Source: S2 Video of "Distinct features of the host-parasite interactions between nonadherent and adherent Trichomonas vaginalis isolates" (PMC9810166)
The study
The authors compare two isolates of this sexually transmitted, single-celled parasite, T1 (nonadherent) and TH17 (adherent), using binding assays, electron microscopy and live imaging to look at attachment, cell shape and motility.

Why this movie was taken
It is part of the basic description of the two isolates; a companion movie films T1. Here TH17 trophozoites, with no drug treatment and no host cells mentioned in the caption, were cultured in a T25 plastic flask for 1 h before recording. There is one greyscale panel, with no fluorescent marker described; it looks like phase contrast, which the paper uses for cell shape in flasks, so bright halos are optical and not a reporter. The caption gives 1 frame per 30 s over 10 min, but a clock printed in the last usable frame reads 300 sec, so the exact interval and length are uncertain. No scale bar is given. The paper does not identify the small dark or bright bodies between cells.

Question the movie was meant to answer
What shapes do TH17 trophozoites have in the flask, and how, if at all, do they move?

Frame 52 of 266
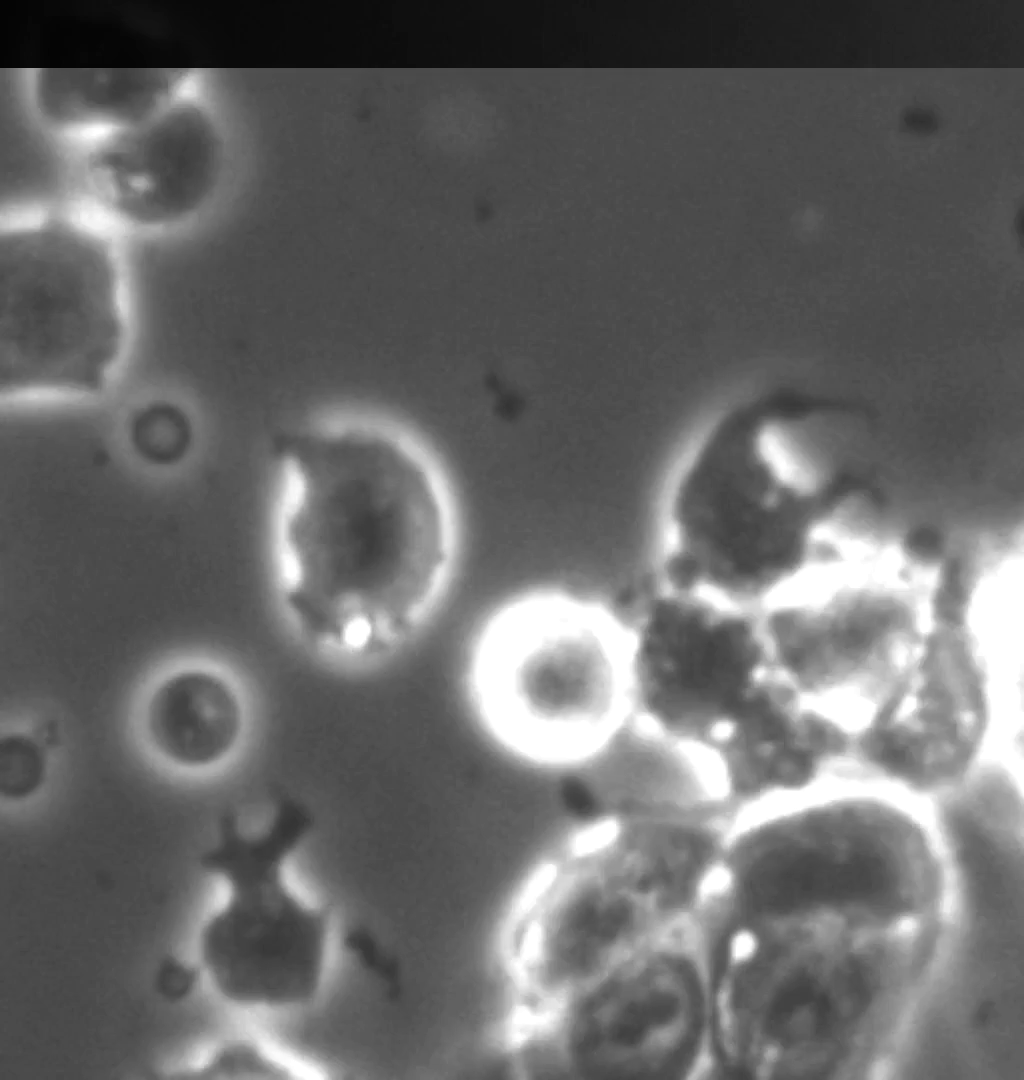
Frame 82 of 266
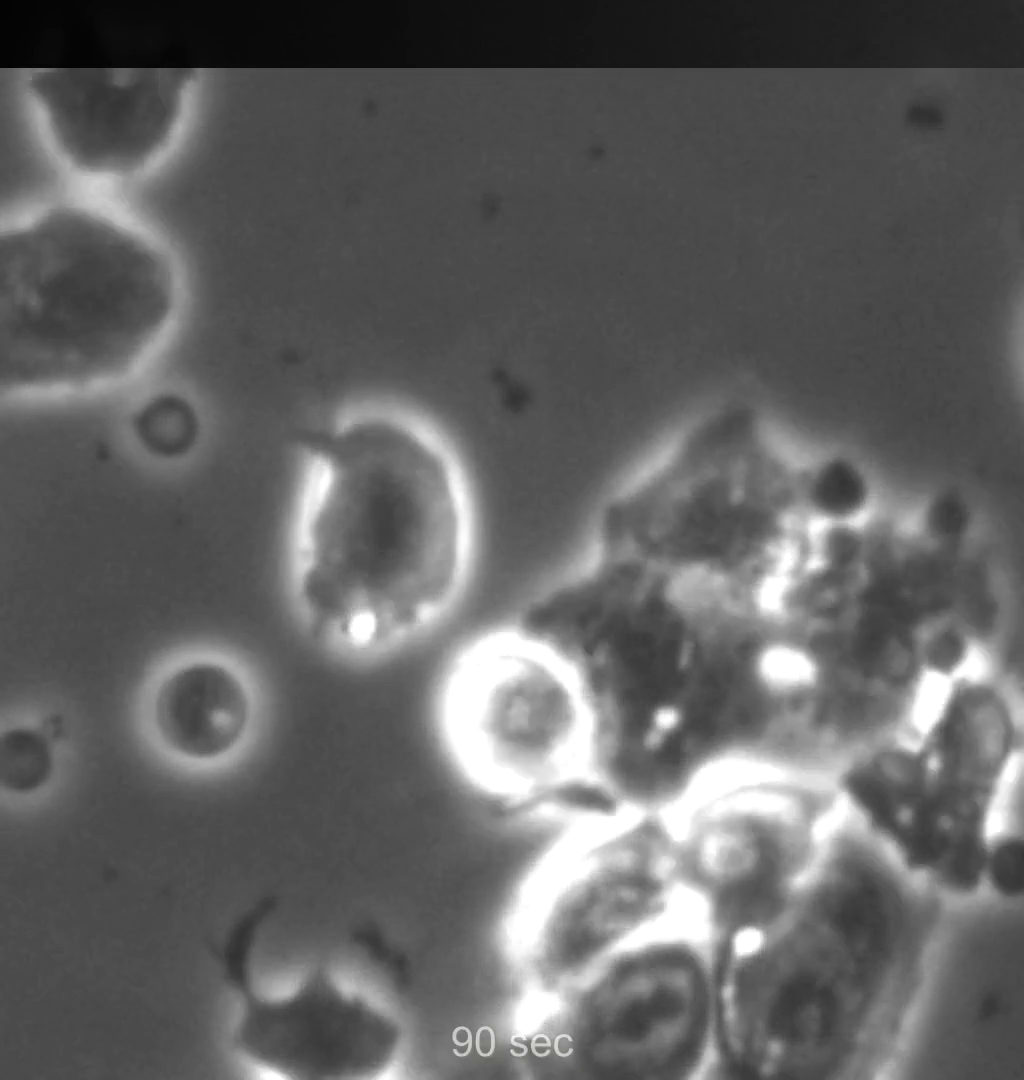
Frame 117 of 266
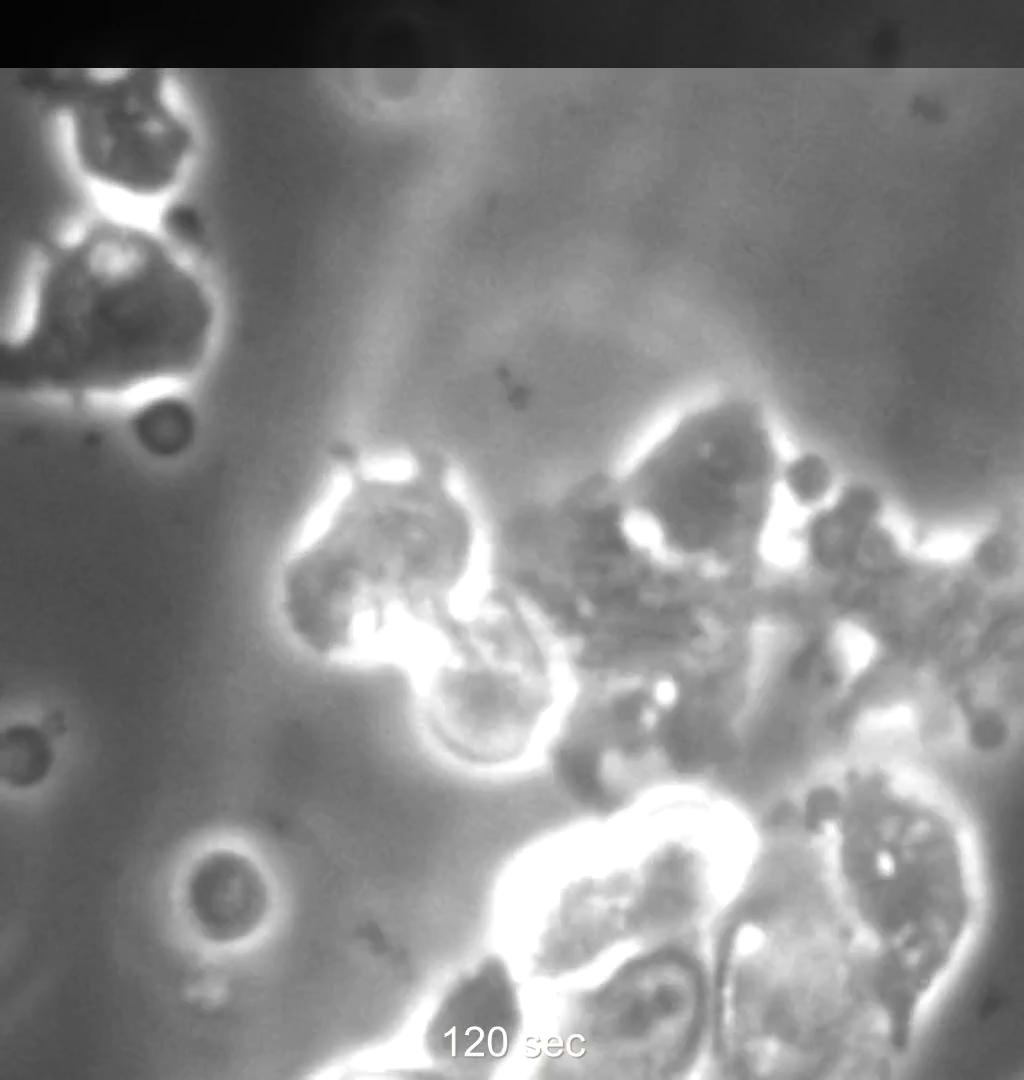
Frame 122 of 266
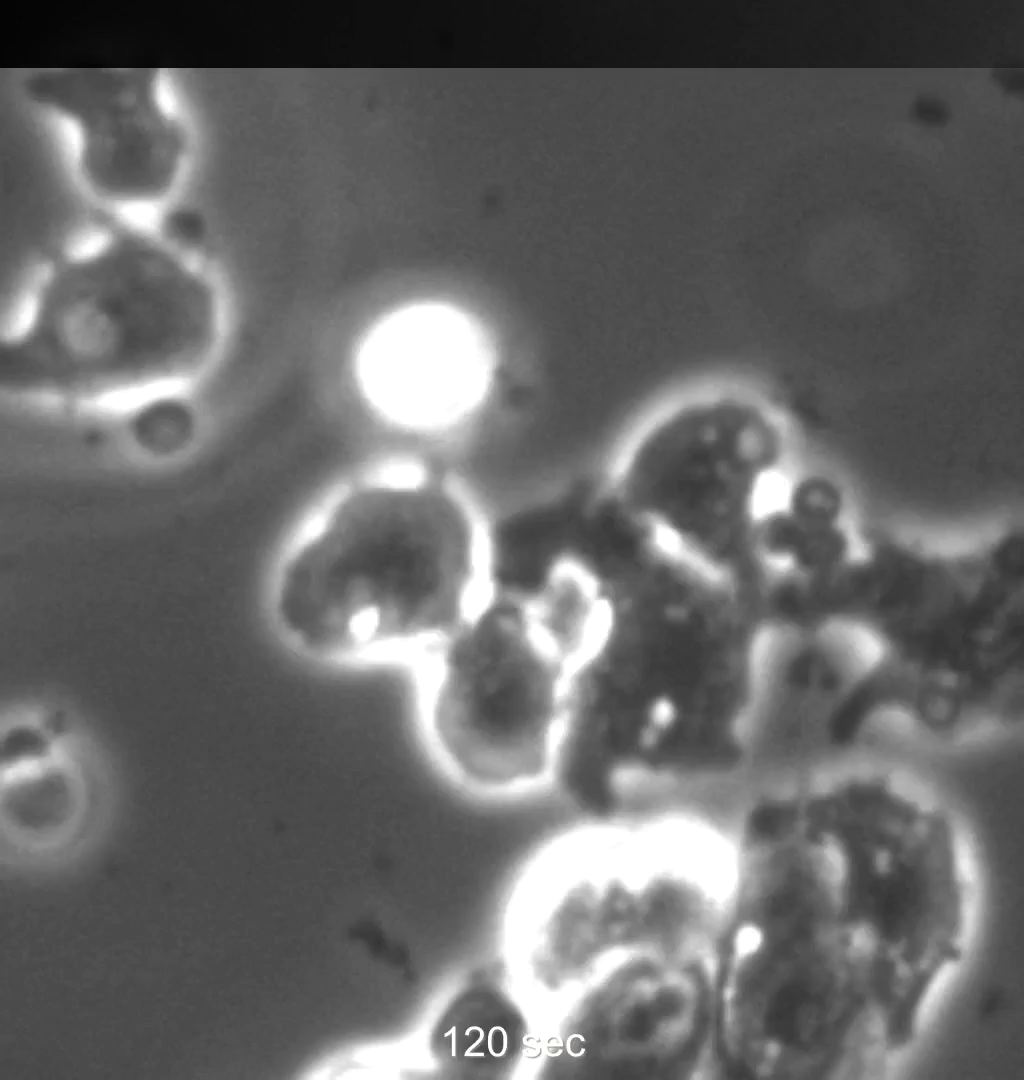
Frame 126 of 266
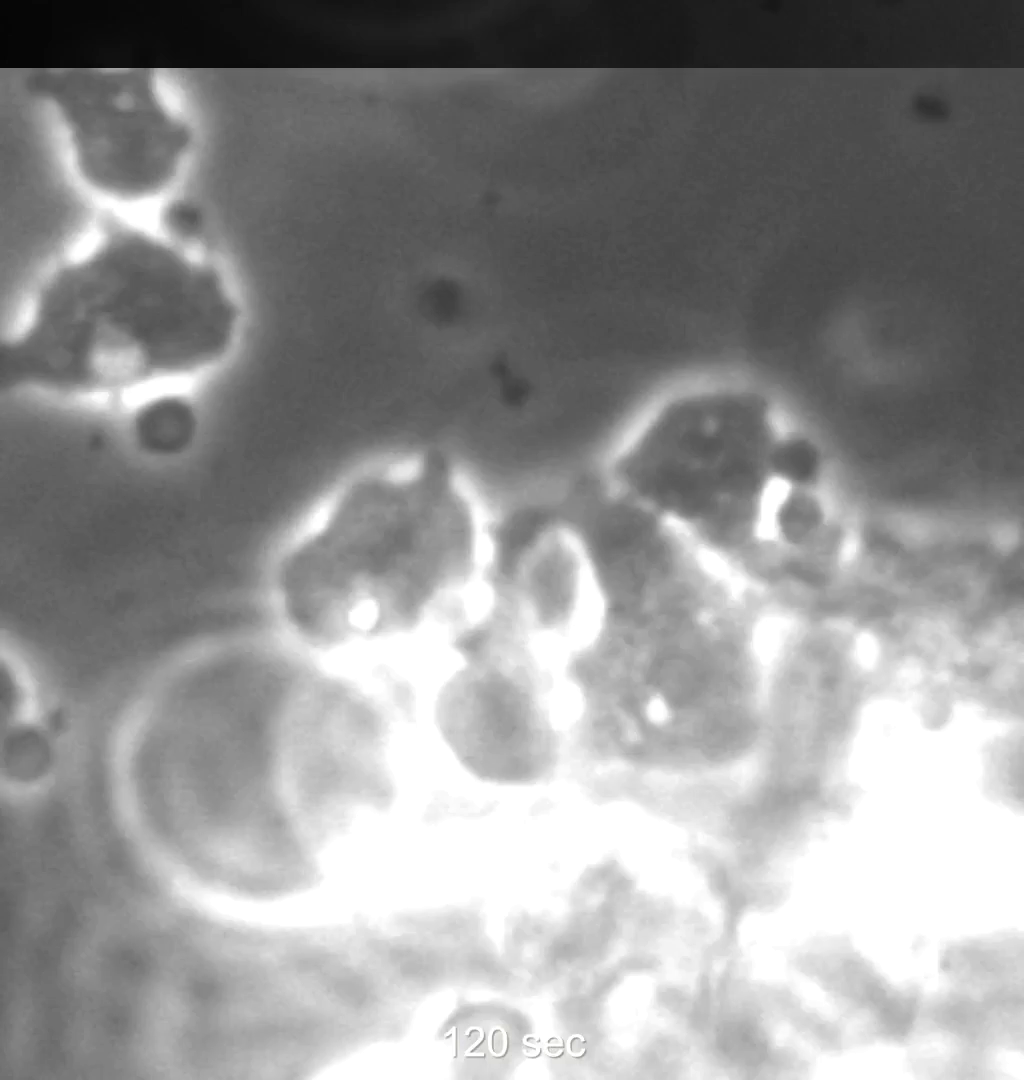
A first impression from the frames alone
Different cells share one retraction cycle: a hollow opens, horns remain, the body moves away. The same sequence recurs: a bright concavity opens in a flat cell, one or two dark horns remain beside it, the body shifts away from the opening and the horns shorten (forked cell 45-96; former drop-shaped cell 177-206; distant lower cell 226-241). The upper cluster cell shows similar hollows at 52-59 and 147-161. The notes describe these individually. Together they suggest that the rear fails between two held corners instead of peeling evenly, so the hollow may mark the future rear. Since T. vaginalis genomes appear to lack myosin (cited in the notes), membrane tension and actin loss could supply the inward collapse.

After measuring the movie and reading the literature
Crawling Trichomonas hollows one side as it retracts
In four flat, crawling Trichomonas cells a bright bay repeatedly opened in one side beside dark arms, usually but not always on the side the cell was leaving, and mostly when the cell was already moving that way.

The stronger half of the idea, that a bay marks the future rear, did not hold up well. In the forked cell, the main example, 0 of 3 bays were followed by long-lag motion within 60 degrees of 'away from the bay' (126, 62 and 77 degrees). Across 7 bays with earlier images, motion up to onset fitted the bay better than long-lag motion after it in 5. Tests of mechanism (live actin, adhesion imaging, inhibition) cannot be run on these files.

The weaker half is real. A bright bay opens in one side of a flat TH17 cell, with one or more dark arms beside it, in all 4 named cells and 8 scored bays. The movie has only 49 distinct images, each repeated, and the stage jumps, so positions were referred to stationary debris.

The bay is best read as a place where the thick body has pulled back from its former border. In the forked cell at frames 22-27 it appears just inside the edge, with arms along the earlier outline. In the one image where an arm could be measured, all its detected pixels lay within the frame-17 outline. That favours leftover margin over newly extended arms, in one cell. Brightness in a concavity is expected from phase contrast; this is optical knowledge, not measured here.

Direction is a tendency. Short-lag motion was within 60 degrees of the prediction in 6 of 8 bays (mean cosine 0.66), long-lag in 5 of 8 (0.52), and motion before onset in 7 of 7 (0.86). The lower cell supports the idea best: 3 and 11 degrees, and it advanced faster after its first scored bay, yet it was already moving. These readings are by eye, unblinded, and come from four cells, so the nominal p values are weak. The 'shared cycle' is also too neat: the forked cell's prongs at 47-52 flank a different notch, and the drop cell's single horn predates its bay.

The T1 flask movie shows no flat cells and no bays in sampled frames. No other opened movie films flat TH17 cells the same way, so repetition is untested. The source paper names amoeboid migration and shows static flask cells and whole-cell tracks. The nearest paper opened, from the same group, treats the front of the cell. What is left is a modest description of rear shape in four cells. Blinded scoring of many cells, with and without bays, would decide whether bays precede polarity.

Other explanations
1. The bay sets or foretells the future rear (about 12%): for, short-lag 6 of 8 within 60 deg, mean cosine 0.66, and the lower cell sped up and aligned better after its bays; against, forked cell 0 of 3 at long lag, motion before onset fits better in 5 of 7.
2. Two arms actively extend around fluid or debris, as a macropinocytic or phagocytic cup (about 10%): for, enclosed lens with thin arms at f7, f22, f67, and the f7 bay shrinks by f17; against, at f22-27 the arms lie on the old border and the bay widens and opens.
3. Halo from a rounded neighbour, or a vacuole, taken for a bay (about 5% for the set): plausible inside the cluster, so the f32 upper-cell bay beside a bright round cell was excluded; unlikely for isolated cells.
4. Stage shift: not the main cause, since angles are debris-registered and long-lag shifts are 26-125 px; the 26 px case (f7) is the weakest.

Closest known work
Nearest opened: PMC10434240 (passages), same group and isolate. Same: TH17 crawls by pseudopod-like protrusions in time-lapse; latrunculin B reduces morphogenesis and migration. Differs: it describes the front (F-actin and TvFACPalpha at leading pseudopods); no rear bay or arm geometry in the passages read. Left as new: only a description of the bay-and-arm rear in four T. vaginalis cells.
Not opened, abstract openings only: PMC5863766, whether migration starts at the front or by rear retraction, title reports rear-driven starts for repellents; PMC6863396, membrane tension and rear retraction in vertebrate cells through RhoA; PMC10397319, bodies on retraction fibres at trailing edges; PMC5532237, concave regions of Dictyostelium bleb, so concavity there precedes protrusion. None was read for the specific geometry, so that match is general knowledge.

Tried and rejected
Automatic threshold masks and watershed outlines failed visual checks because halo, grey interiors and touching cells broke the outlines; discarded. Body extents and bay centres were then read by eye from debris-registered grids, unblinded, with an 8 px error simulation. Excluded: f32 upper-cell bay (bright round neighbour) and the first lower-cell notch, f102-122 (cut by the image edge). Arm-footprint test at f32 detected no pixels. No conversion to microns or seconds: no scale bar, conflicting clock. No scoring of flat cells without bays, so specificity is unknown.

